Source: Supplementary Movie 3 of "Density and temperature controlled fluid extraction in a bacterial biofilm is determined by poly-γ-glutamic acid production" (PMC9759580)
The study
The authors place a 3 µl drop of B. subtilis on MSgg agar, a biofilm-promoting medium, let it dry, and film the young colony from below, through the agar, during its first hours of growth. Drying leaves more cells at the rim of the drop than inside it.

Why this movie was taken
It is a particle image velocimetry (PIV) analysis of brightfield images, which estimates local movement from shifts in image texture between frames. The strain appears to be the wild type, NCIB 3610, grown at 38 °C. Blue to yellow shows velocity magnitude (colour bar to 1.2e-05 m/s, i.e. 12 µm/s); small arrows are velocity vectors. The flat red area is agar outside the colony, not a speed. A matching still in the paper was taken about 4.5 h after deposition, at 10 frames per second; this timing is assumed, not stated, for the movie. No clock or scale bar is visible.

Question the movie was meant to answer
Is there movement inside the colony near its edge at this stage, and if so where, how fast and how is it organised?

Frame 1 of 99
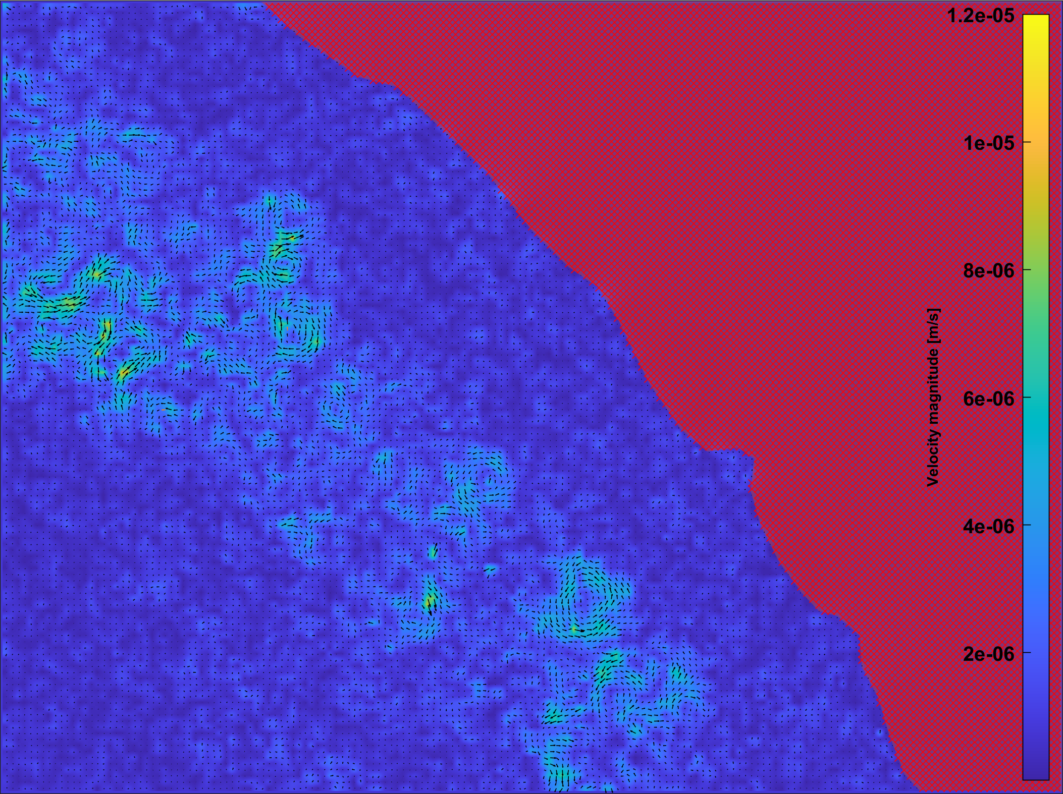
A young *B. subtilis* colony is already churning in a band set back from its edge, while the outermost margin and deeper interior stay comparatively still. In other work, this species divides its labour: some rods rotate flagella and swim, while others shut motility down, often stay linked in chains, and secrete the exopolysaccharide and TasA fibres that bind a biofilm. Drying has left a crowded rim, where division adds more cells and the agar supplies water and nutrients. The experiment asks whether cells there still move, and how their motion is organised.

In this frame, neighbouring vectors align into short streams and curved, vortex-like loops, but headings differ from patch to patch. Much of the active band moves at roughly 3–6 µm/s, with small spots near 8–10 µm/s; the quiet zones mostly read below 2 µm/s, where real motion and PIV noise are hard to separate. Growth would push cells far more slowly, and simple drainage should favour one direction, so flagellar swimming in a dense, wet layer, as in bacterial turbulence, is the likely cause. The still margin may hold matrix-bound, jammed or poorly wetted cells; velocity alone cannot distinguish these, nor can one frame show how long the swirls last.

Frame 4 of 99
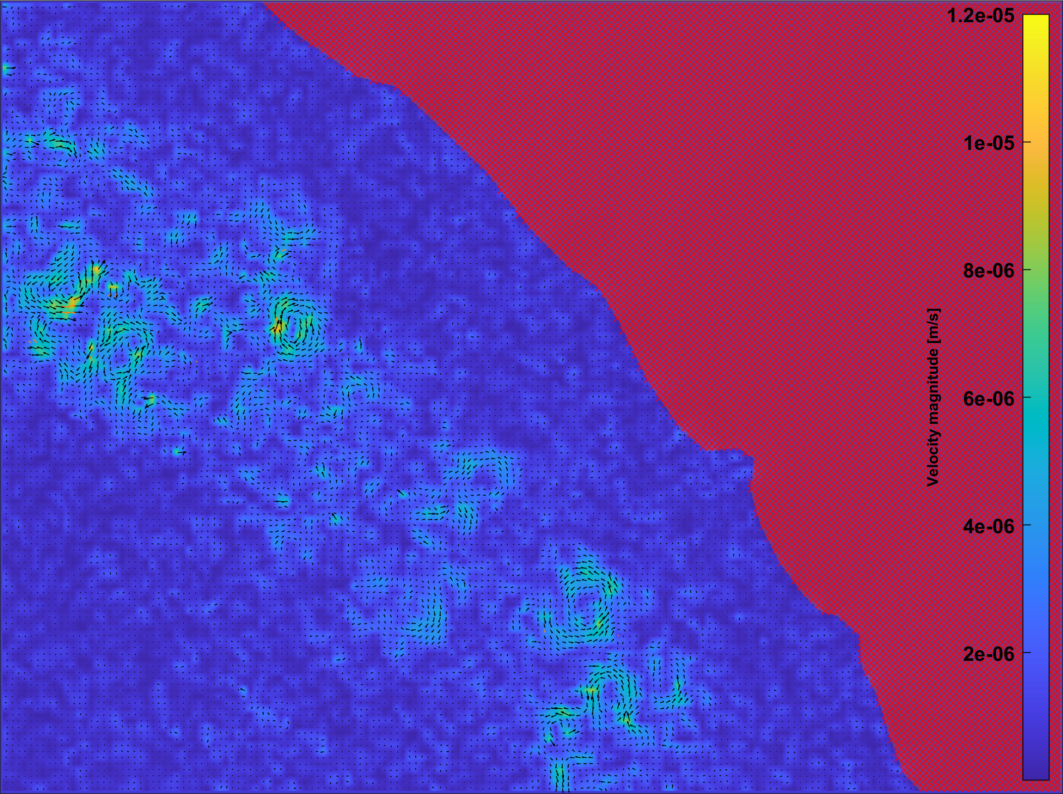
The swimming cells keep some of their swirls while rearranging the streams between them, so the band looks collectively driven rather than randomly flickering. On its outer side, an existing loop tightens into a compact vortex that spins about half again as fast, with vectors opposed across its centre and its inward flank rising to about 9 µm/s. Another loop nearer the margin holds its place at about 4–6 µm/s and turns in the opposite sense, while a brief fast spot in mid-band fades to a slower patch.

Closed circulation carries few cells toward the edge, which further weakens drainage as the driver. Probably, crowded rods align on contact and push fluid with their flagella; that flow turns and carries neighbours, reinforcing a loop until competing streams bend it. At the assumed 10 frames per second, only 0.3 s has passed, too short to judge vortex lifetime. The margin and interior stay quiet. Whether the colony spreads cannot be read here, because the agar outline is probably a fixed mask.

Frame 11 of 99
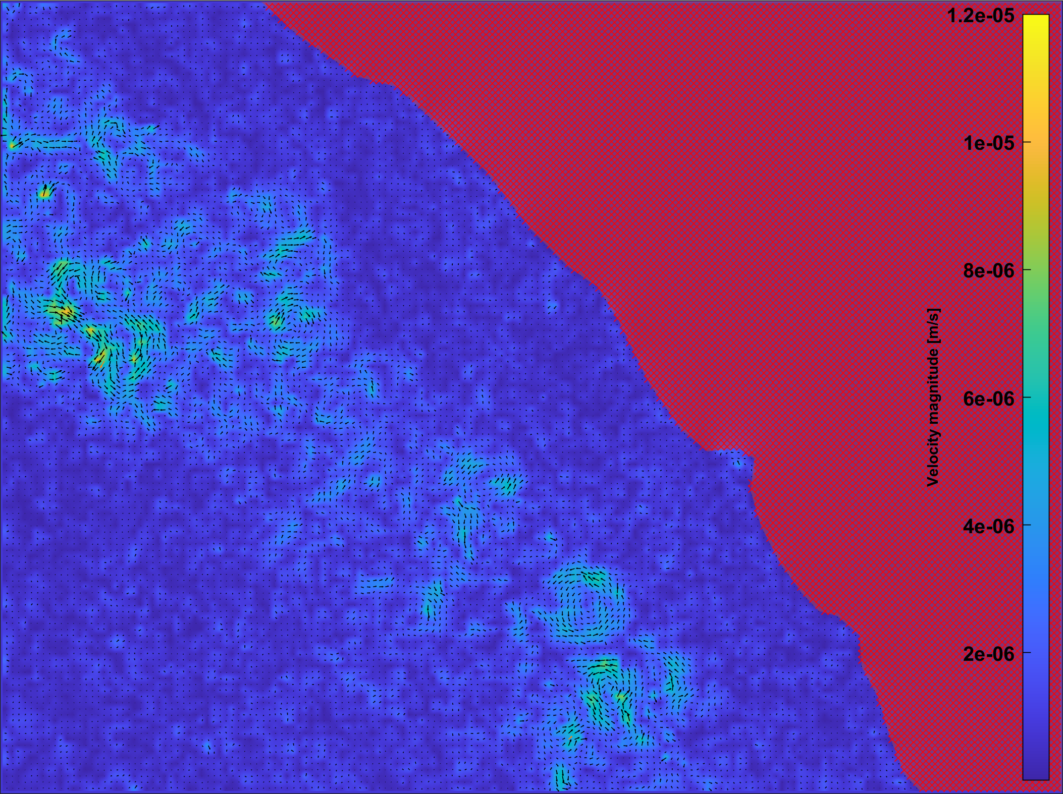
The swimming cells now show vortices of different steadiness. The compact vortex on the band's outer side falters: its closed outline opens to an arc, then to short streams, within about 0.7 s at the assumed frame rate, and its spin drops by about 40%. Those streams still turn in the same sense around the same centre, so the vortex weakens rather than disappears. The loop nearer the margin persists and rounds into a nearly complete ring, at about 4–6 µm/s around a slow centre. Deeper in the band, cells at up to 9–10 µm/s briefly curl into another loop that is already distorting.

The weakening vortex sits among many competing streams, which probably shear it. The steady ring lies where the active band is narrow, so slow surroundings may shield or confine it; in other work, confining dense *B. subtilis* in small wells or chambers stabilises single vortices (PMC11929451, PMC6203773). A local wet pocket is another possibility. Because the band holds its place while its flows rearrange, local conditions such as fluid depth, crowding or matrix probably set where cells can move.

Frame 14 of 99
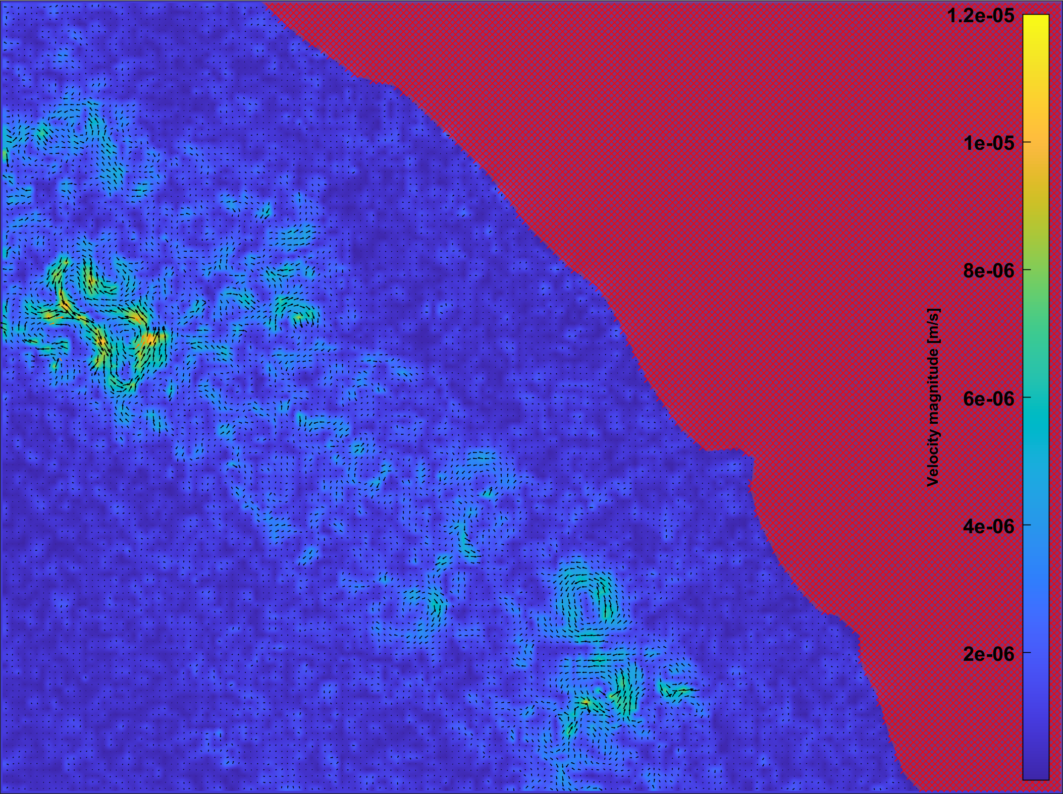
The swimming cells deep in the band now link separate streams into one fast, winding current. Over about 0.3 s at the assumed frame rate, short patches join into a nearly continuous path at about 7–10 µm/s that makes a U-turn beside the quiet interior. The earlier note judged this loop to be already distorting; instead it is reorganising and strengthening. Rods probably align along the shared stream and add their flagellar thrust, while the slow interior turns the flow back, since fluid that cannot pile up must circulate. A locally deeper or more motile patch could also explain the speed.

The ring nearer the margin survives but becomes elongated. Just beside it, another group of cells briefly closes into a ring, then opens into crossing streams. A narrow active band therefore does not by itself stabilise a vortex, which weakens the simple confinement explanation and leaves room for local differences in wetness, cell density or neighbouring flows.

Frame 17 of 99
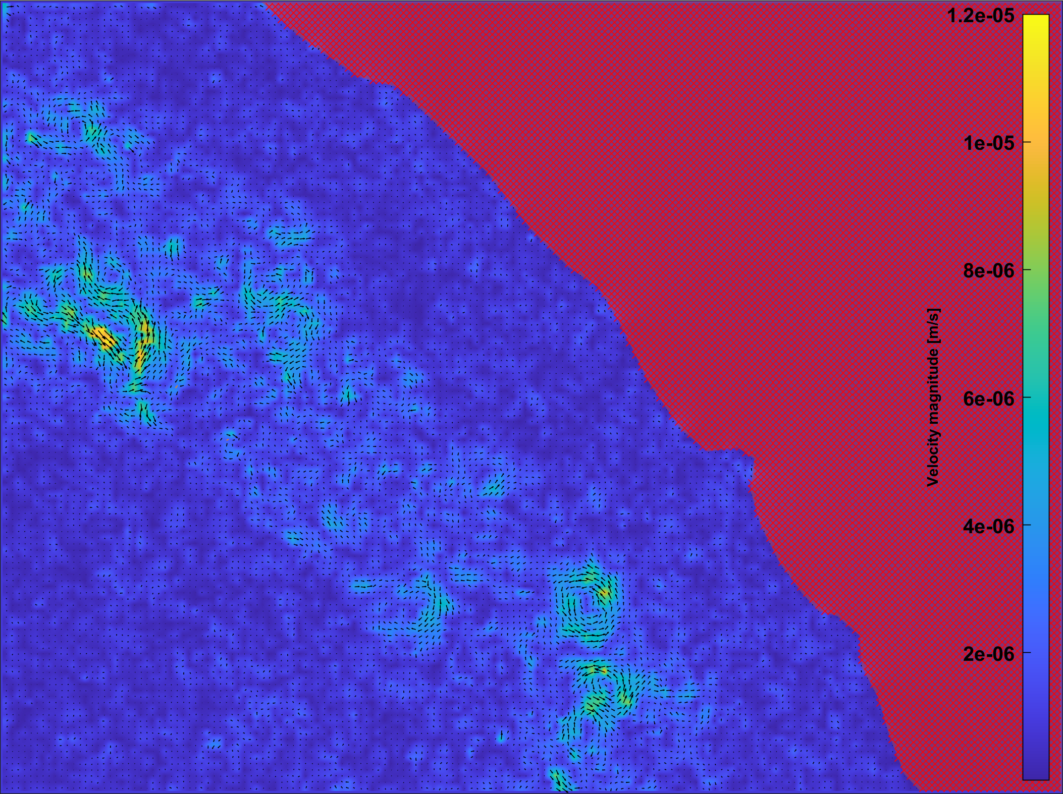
The swimming cells keep the deep current fast but fold it more tightly. Its open U-turn narrows into a wedge of two streams at about 8–11 µm/s beside the quiet interior, while the outer one lengthens into a continuous curve. A strip of strong rotation of one sense fills the gap between them, so the streams pass in opposite directions, as the two limbs of one turning current, rather than merging. The wedge stays near that boundary through 0.3 s (assumed frame rate), so the slow interior probably still deflects the flow, perhaps because matrix or jammed cells resist it.

Near the margin, the long-lived ring regains a squarer, fuller circuit and quickens to about 8 µm/s on one flank. Beside it, crossing streams bend through an arch and close again into a compact vortex. Such recurrence partly revives the idea that wetness or confinement favours rotation here, although the ring's own flow could also be turning its neighbours. Toward the band's outer side, a broader loop forms and then loosens in outline while its cells keep turning weakly, so crowding there limits how well a circuit closes.

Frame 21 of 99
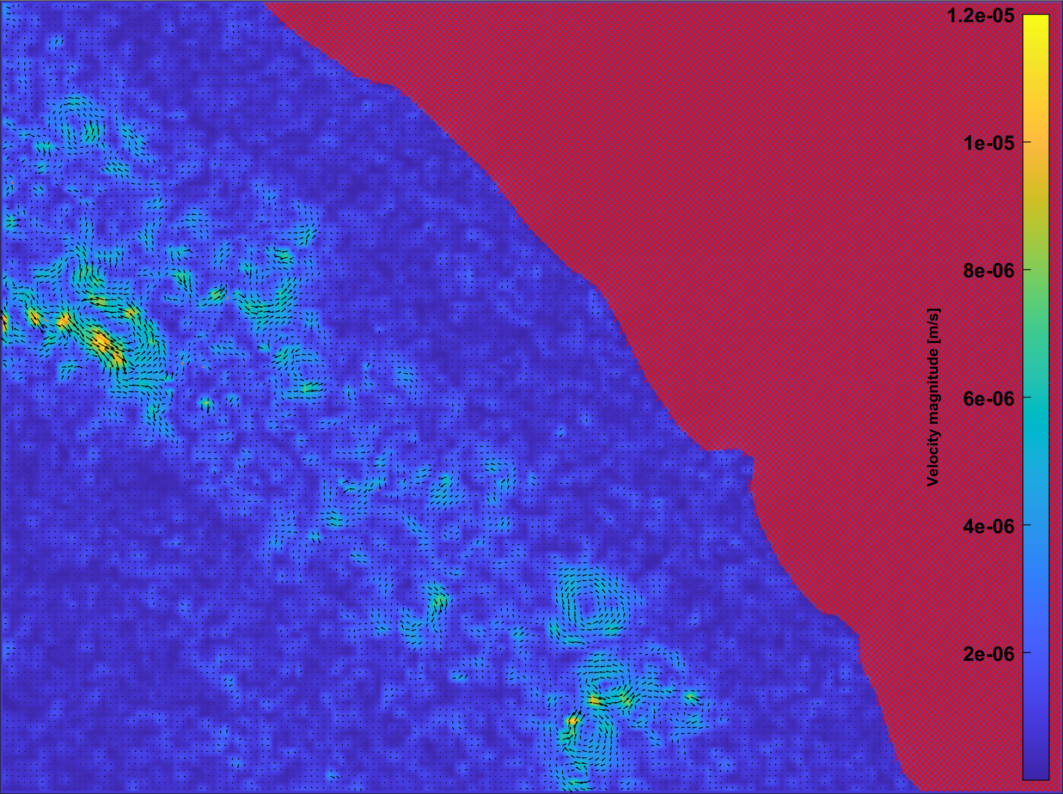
The swimming cells deep in the band reshape their folded current from a wedge into an elongated hairpin. Vectors now cross between its two flanks at the broadened tip, around a slow strip, which favours a turning circuit over simple merging, although a side branch shows that it is not fully closed. The inner flank stays near 10–11 µm/s, while the outer one surges, then drops to about 6–8 µm/s. The fold stays beside the quiet interior, so that boundary probably keeps turning the flow while the swimmers' alignment and thrust fluctuate.

Near the margin, the long-lived ring slows to about 4–5 µm/s but keeps its place and circuit, so its persistence does not depend on fast motion. Its neighbour gives way to an arch and a second loop, joined by streams with spots at 9–10 µm/s, perhaps because adjoining eddies drive shared flow. The steady ring beside a rearranging neighbour makes local wetness or geometry likelier than width alone, but neither is measured here.

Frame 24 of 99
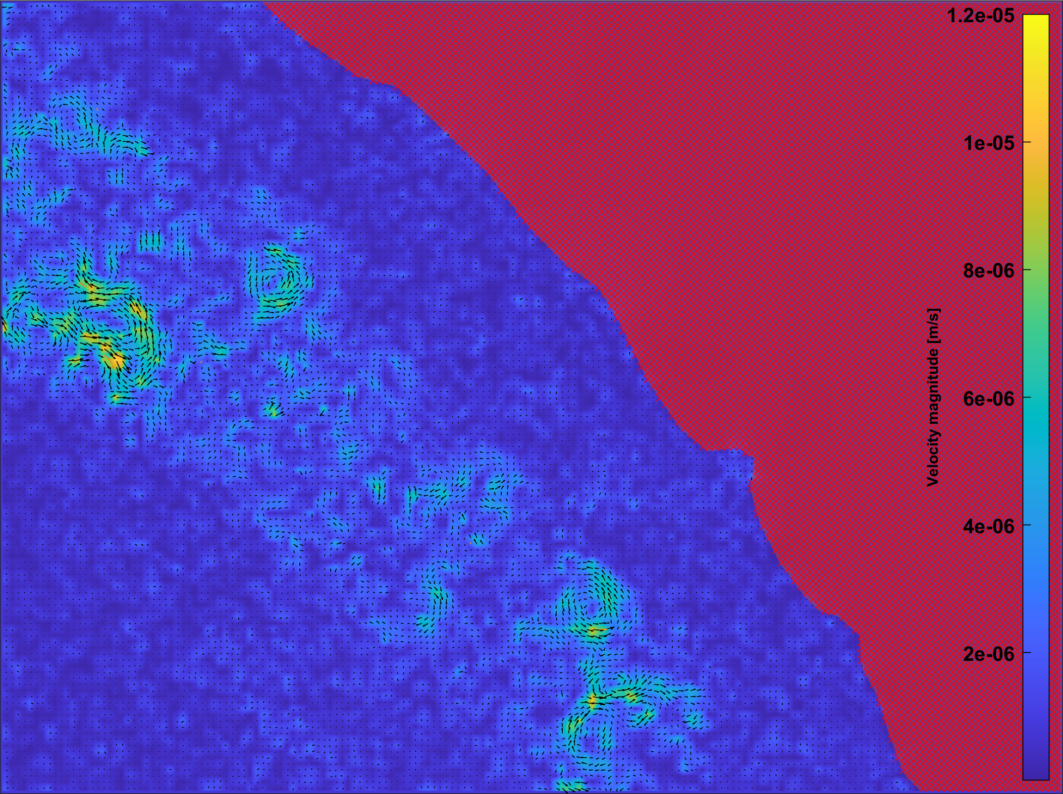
The swimming cells on the band's outer side organise a vortex from weak, disconnected streams. An open arc curls round, closes and becomes a compact ring at about 5–8 µm/s around a slow centre, all within 0.3 s at the assumed frame rate. This is not the earlier vortex rebuilt: it turns in the opposite sense and lies about one ring-width farther along the band, while rotation at the earlier site has nearly faded. The cells can therefore support either sense on this side; whether this ring lasts is still open. Its fast circuit is only about two-thirds as wide as that of the long-lived ring near the margin, so ring width is not uniform across the band.

Deeper in, the hairpin's outer flank recovers to about 8–10 µm/s while the inner stays at 10–11, and its slow core widens, making a fuller but still branched circuit. The long-lived ring becomes lopsided, with a fast spot facing its neighbour, whose lower loop opens into forked streams. Coupling between adjacent flows is plausible, but unproven.

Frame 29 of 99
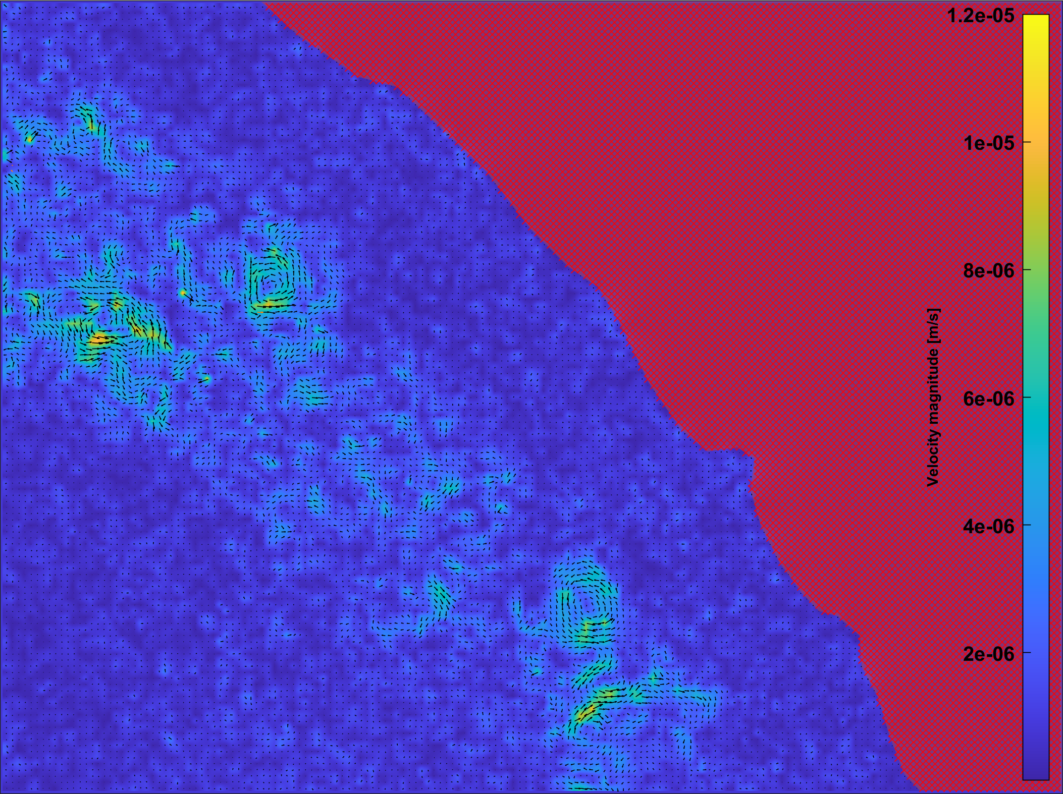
The swimming cells on the band's outer side now sustain the vortex they built. It opens on one flank, weakens, then closes again into a fuller, squarer ring, with its inner flank reaching about 8–9 µm/s after 0.5 s (assumed frame rate). Rotation here can falter in outline and recover, so some local feature, such as wetness, may favour it, or the surrounding streams may simply have calmed.

Deep in the band, the hairpin shortens into a compact circuit around a slow core, still at about 10 µm/s. Its core then flattens and its flanks split into shorter streams, yet the cells keep turning about as strongly in the same sense, so the pattern of fast patches changes more than the rotation beneath it. In other work, aligned swimmers that push fluid rearward tend to buckle their own streams, which could explain the splitting.

Near the margin, the long-lived ring evens out again at about 5–8 µm/s, while its neighbour's forked streams consolidate into one oblique jet with a side branch. Steadiness beside a changing neighbour again suggests a locally anchored vortex.

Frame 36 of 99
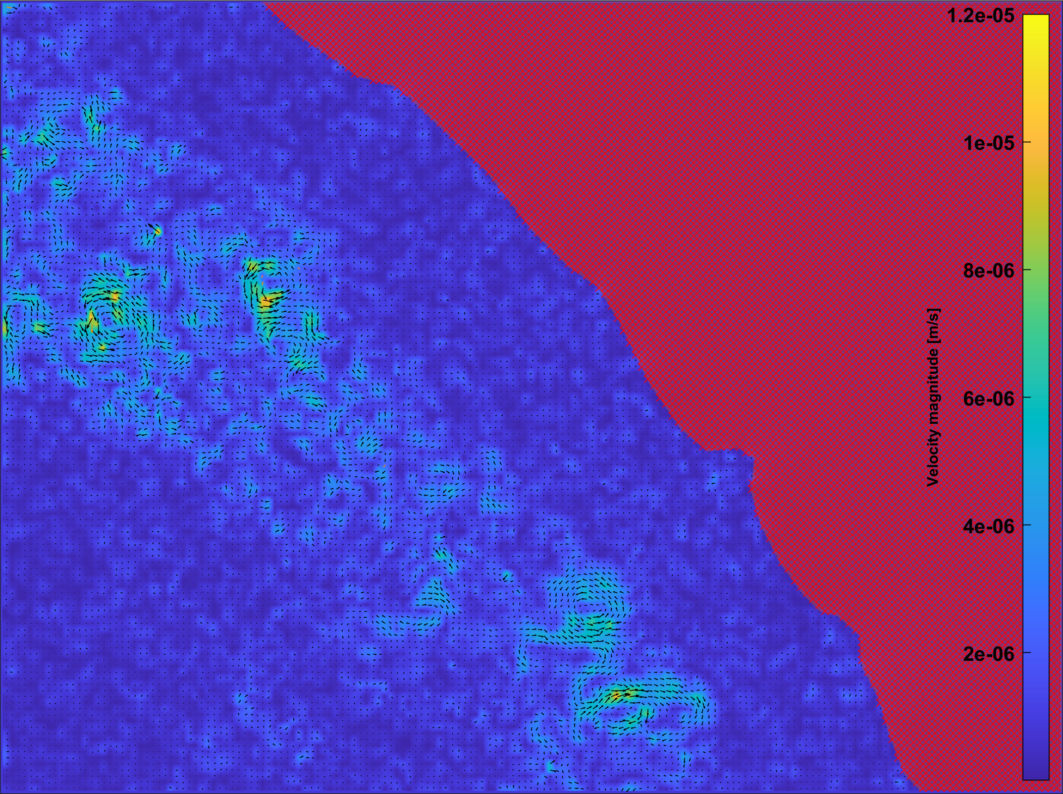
The swimming cells deep in the band draw their split flanks back into a visible ring. Scattered streams close around a slow core within about 0.2 s (assumed frame rate) and stay a ragged ring to the end of this 0.7 s interval, with spots at 9–10 µm/s. The cells never stopped turning in between, and their rotation slightly strengthens, so this is one continuing vortex whose outline breaks and mends.

The outer-side vortex changes outline the other way. It tightens and reaches about 9–10 µm/s, then its flank facing the colony edge fades, leaving a C-shaped arc and finally one fast stream with a slower tail. Rotation inside the arc nevertheless stays strong. Rods on the weak side may be less well aligned, or part of their flow may leave into a neighbouring stream; PIV cannot separate these.

Near the margin, the long-lived ring flattens and opens inward but holds its place, while its neighbour's jet curls into an elongated loop that turns the opposite way. Rotation held at several sites favours local anchoring, though self-organised flow could also persist this long.

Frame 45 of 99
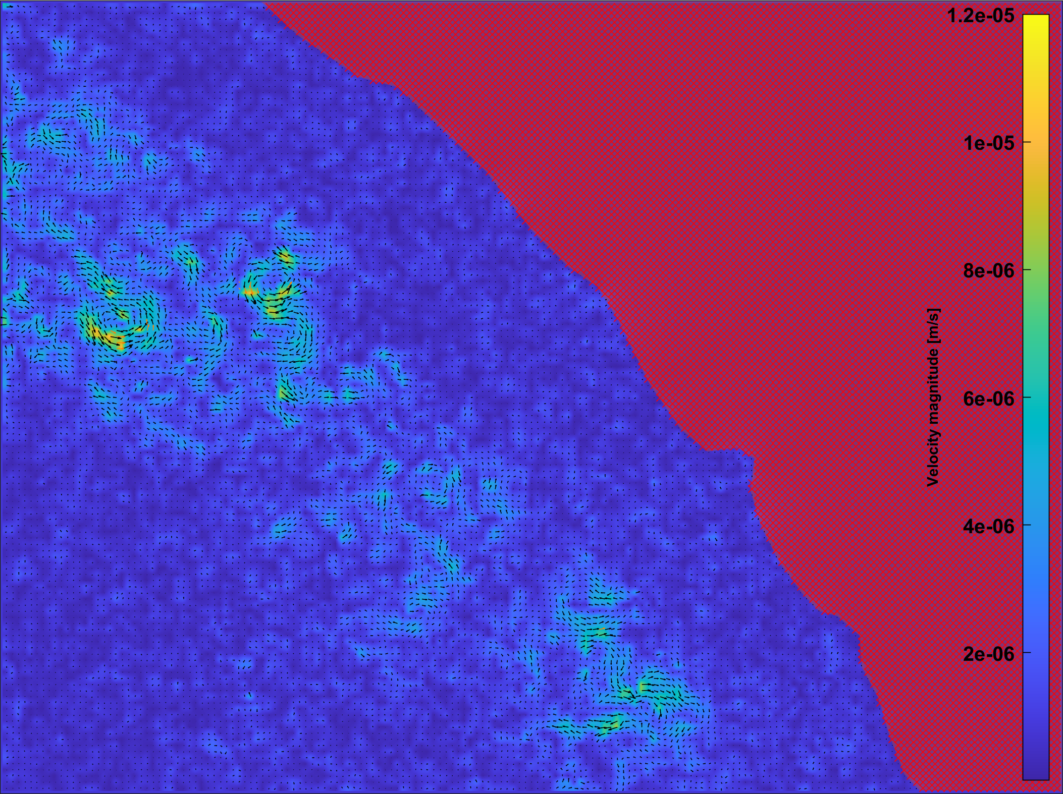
The swimming cells on the band's outer side close their open arc again almost at once, within about 0.1 s at the assumed frame rate, and keep rotation going for most of this 0.9 s interval. The ring reaches about 9–10 µm/s and ends patchier. A hooked stream on its inward side is part of a second, weaker circulation turning the opposite way, where the first outer vortex had faded; the two share a flank, so one may help drive the other. Deep in the band, the circuit also lasts, becoming broader and fastest on its interior-facing flank. Both vortices hold despite their high speed, probably because local fluid depth or cell density lets many rods push together.

Near the margin, the long-lived ring first rounds up, then its outline fragments into a bent chain of streams leading to its neighbour, whose loop also opens. Its spin drops by about a third, but the cells keep turning in the same sense at the same place. Since the remnants still move at about 5–7 µm/s, the circuit has lost coherence rather than flagellar drive, perhaps through coupling to the adjoining flow.

